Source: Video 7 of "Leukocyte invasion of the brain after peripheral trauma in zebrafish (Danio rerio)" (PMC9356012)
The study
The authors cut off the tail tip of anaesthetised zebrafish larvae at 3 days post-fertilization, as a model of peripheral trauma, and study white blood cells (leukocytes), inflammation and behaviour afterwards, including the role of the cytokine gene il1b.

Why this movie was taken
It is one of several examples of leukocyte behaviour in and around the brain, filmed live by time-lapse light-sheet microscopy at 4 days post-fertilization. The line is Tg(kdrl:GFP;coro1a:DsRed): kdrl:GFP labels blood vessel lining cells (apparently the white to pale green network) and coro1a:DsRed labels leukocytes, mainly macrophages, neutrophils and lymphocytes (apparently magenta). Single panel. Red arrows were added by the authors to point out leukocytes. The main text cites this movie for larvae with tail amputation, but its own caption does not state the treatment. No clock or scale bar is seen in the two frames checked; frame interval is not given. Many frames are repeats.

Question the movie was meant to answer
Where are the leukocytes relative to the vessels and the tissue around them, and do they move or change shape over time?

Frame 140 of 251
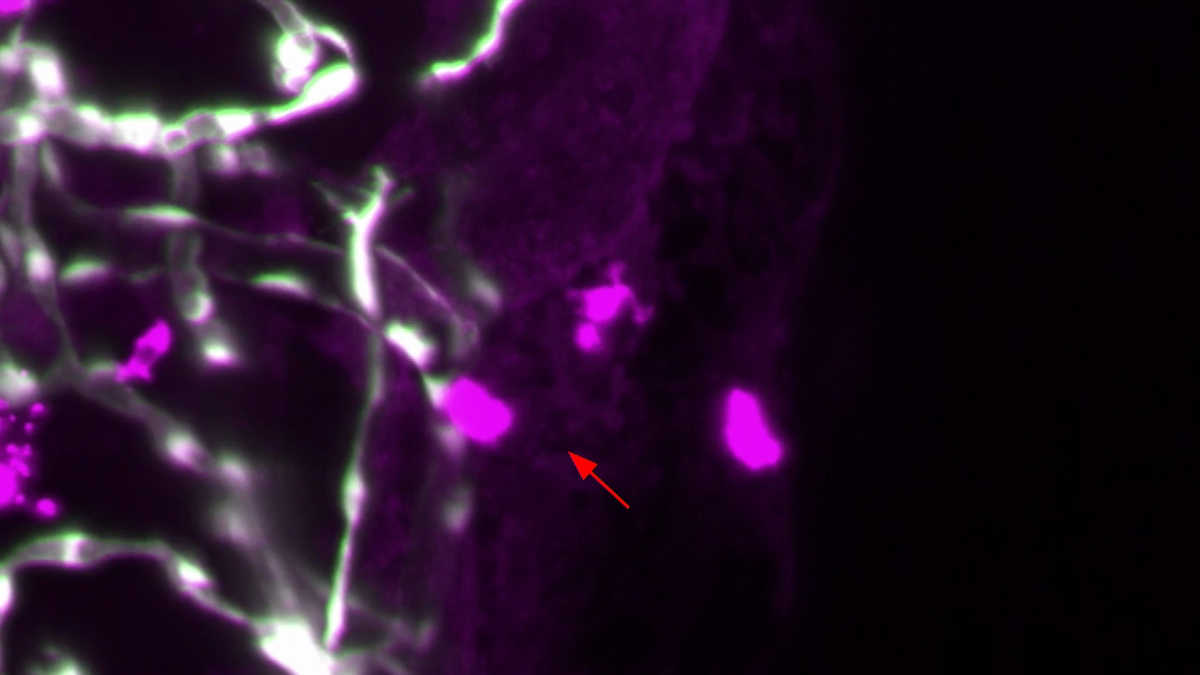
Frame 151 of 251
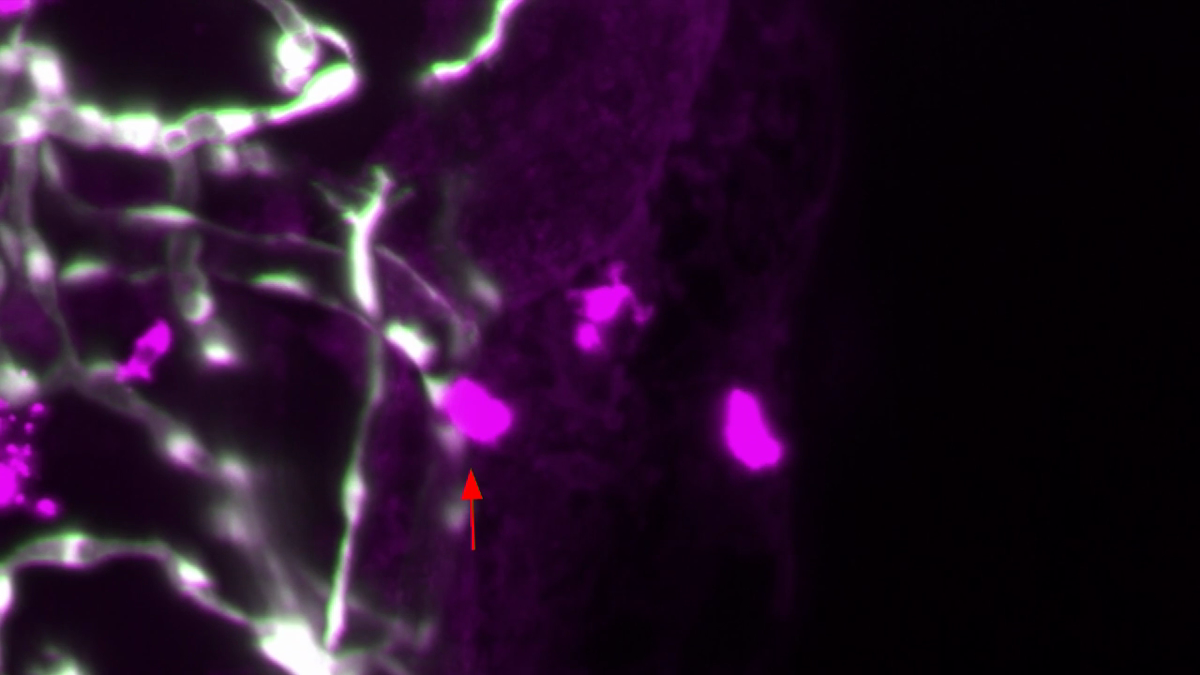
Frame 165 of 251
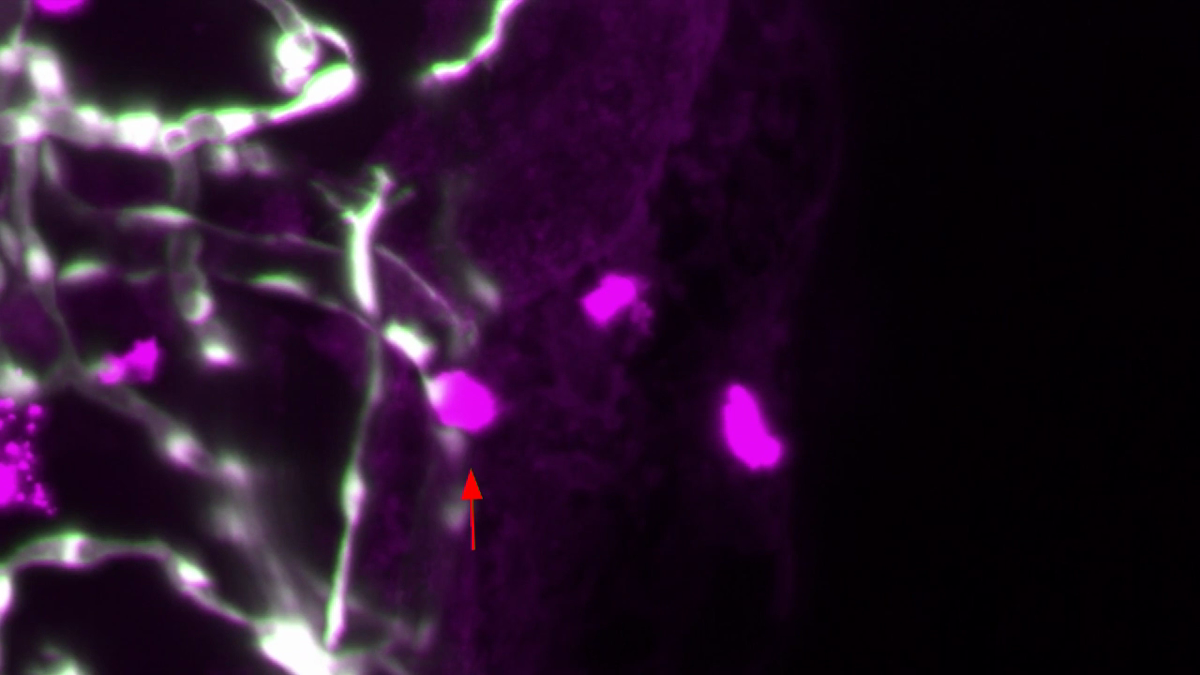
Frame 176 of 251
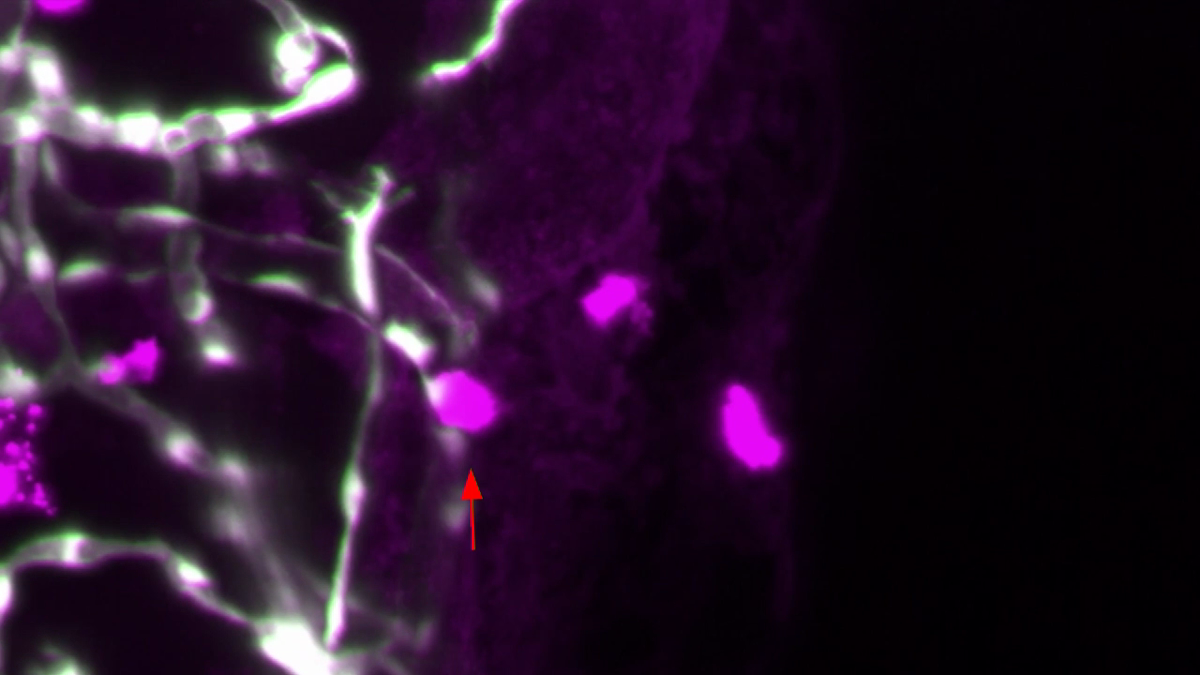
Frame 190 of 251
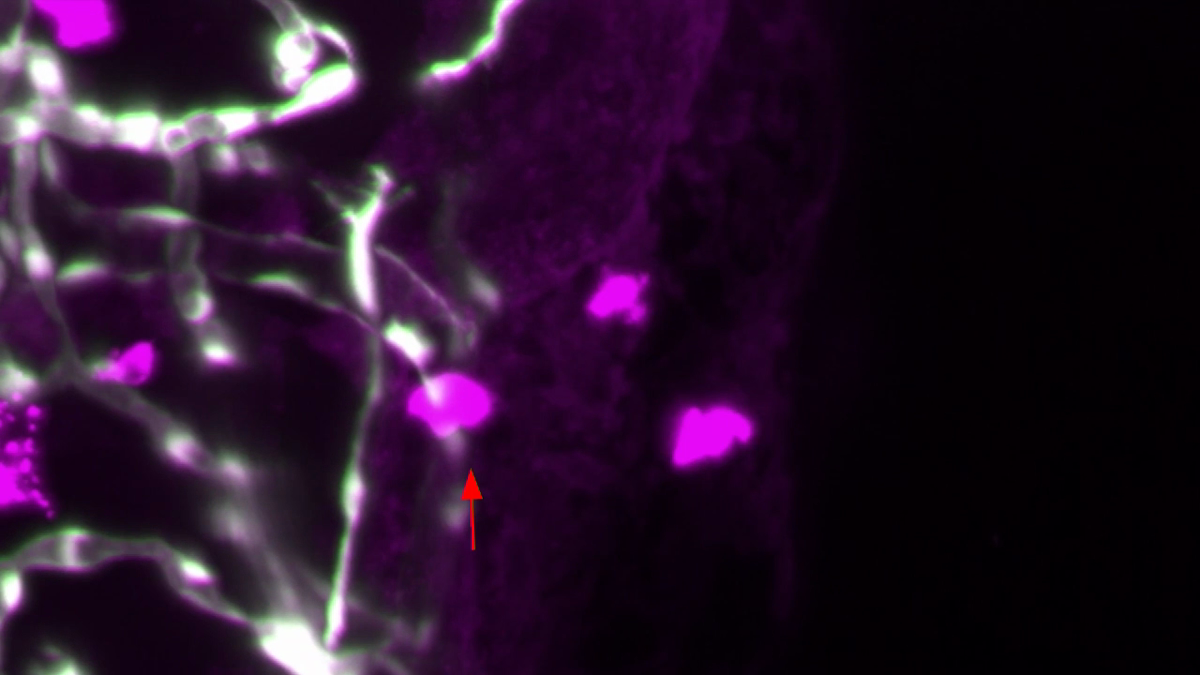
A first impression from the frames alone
A leukocyte crosses two successive vessels nearly at right angles while both stay unbroken. Seen: the cell reaches the thin strand, straddles it, slides over it and leaves. The strand and its swelling re-emerge in the same place and shape. The cell then overlaps the straight vessel with a small lobe beyond it. Known: leukocytes often use vessel walls as tracks, or leave vessels from inside the lumen. Inference: this cell starts outside the labelled vessels and ends across them, so the route looks like inward crawling over or under vessels, not exit from blood. Depth is missing, so a passage through the wall is not excluded.

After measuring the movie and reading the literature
Immune cell passes brain-edge vessel without entering blood
In one zebrafish larva, one immune cell crawls from outside tissue towards the brain, passing above or below a thin blood vessel and partly overlapping a second one, which fits the vessel-independent entry route the authors already report.

The decisive test, depth slices of each crossing, cannot be run on this movie. What follows rests on one cell in one fish.

A leukocyte crawls from tissue beside the hindbrain towards the brain. The first reader saw it cross two vessels nearly at right angles while both stayed unbroken, and inferred inward crawling rather than exit from blood. The 251 frames carry only 21 time points, and the tissue is steady to under 1 px in the frames that matter.

One of the two crossings is complete. The part of the cell medial to the thin strand rises from 6% to 100% over frames 145-246. The strand keeps its bright segments, shifted by no more than about 2.5 px. Its green signal dips 14%, against 9% in a segment the cell never covers, so a small part of the dip is unexplained.

The second crossing is overstated. When the movie ends only 20% of the cell lies beyond the straight vessel, whose green peak under the cell has fallen from 64 to 48; whether it re-emerges unchanged is not seen. Neither encounter is near a right angle: about 57 degrees, then 27-47.

The best reading is crawling outside the lumen, above or below the strand (about 85%). The cell starts outside labelled vessels, is much wider than the strand, and is not carried along it. This is inferred: the saturated overlay makes over, under and through look alike.

I first took a slowing at the strand as a hint of a tight passage at the brain border. A control speaks against it: a second leukocyte, far from any labelled vessel, slows in the same frames. A cause common to the whole movie, such as uneven sampling, is likelier. The arrowed cell's area also falls about 30% and recovers, which the second cell's does not, but turning in depth would do the same.

Video 6 shows another cell passing over vessels, but it is the same recording, so independent repeats are zero. The whole-head videos are too coarse.

The paper already makes the point: a section on vasculature-independent migration, a statement that no leukocytes moved in or out of vessels, and Fig. 4d row 3 showing what appears to be this cell at the strand and the straight vessel. The nearest other paper opened shows microglial precursors moving on the outside of eye vessels in zebrafish. What is left as new is only the geometry of one and a partial second overpass. The finding is ordinary and reported.

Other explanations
1. Pure projection, with the cell many micrometres from the vessel: a sub-case within the 85%, about 45% of the total. For: unmoved strand, additive display. Against: nothing in this movie excludes or favours it.
2. Passage through the wall or brief lumen entry: about 8%. For: no depth; small extra green dip; projected area falls about 30% at the strand. Against: cell much wider than the strand, no widening, no transport along it.
3. Cell inside an unlabelled vessel or lymphatic: about 5%. For: only kdrl is labelled. Against: free shape changes and a slow, wandering path.
4. Drift, splicing or tracking artefact: about 2%. Against: registered drift under 1 px, repeats collapsed.
Separate rival for the slowing: a movie-wide cause such as uneven time sampling. Favoured over a border checkpoint because a second, distant cell slows in the same frames.

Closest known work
PMC9356012 (source, opened): same cell and same reading. Left over: only the geometry of the vessel encounters.
PMC8651297 (opened; nearest other paper): kdrl:EGFP imaging of zebrafish microglial precursors moving on outer surfaces of hyaloid vessels, then leaving to enter the retina; it cites Xu et al. 2016 for tectum colonization independent of the vessel network. Same: movement outside vessels. Differs: development, eye, vessels used as tracks.
PMC5821457 (opened): peripheral macrophages infiltrate larval zebrafish brain via Sdf1b-Cxcr4b; no vessel-crossing geometry in the passages read.
PMC7753044 (not opened, search result only): neutrophils returning to the bloodstream in mouse brain; opposite route, a lead only.

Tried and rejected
Border checkpoint from slowing: my first reading, rejected by the second-cell control. Local bending or widening of the strand: none beyond about 2.5 px. Green dip as a break: mostly matched by an uncovered segment. Right-angle crossing: rejected. Complete second crossing: rejected, 20% beyond at the end. Area dip as vessel pixels dropped from the mask: not supported, since filling the outline adds only about 100 px at frames 158-170. Videos 5 and 6 as independent repeats: rejected, same vessels (template match 0.94 and 0.999) and Video 6 has the same drift. Not testable: depth, lumen entry, injured versus uninjured.

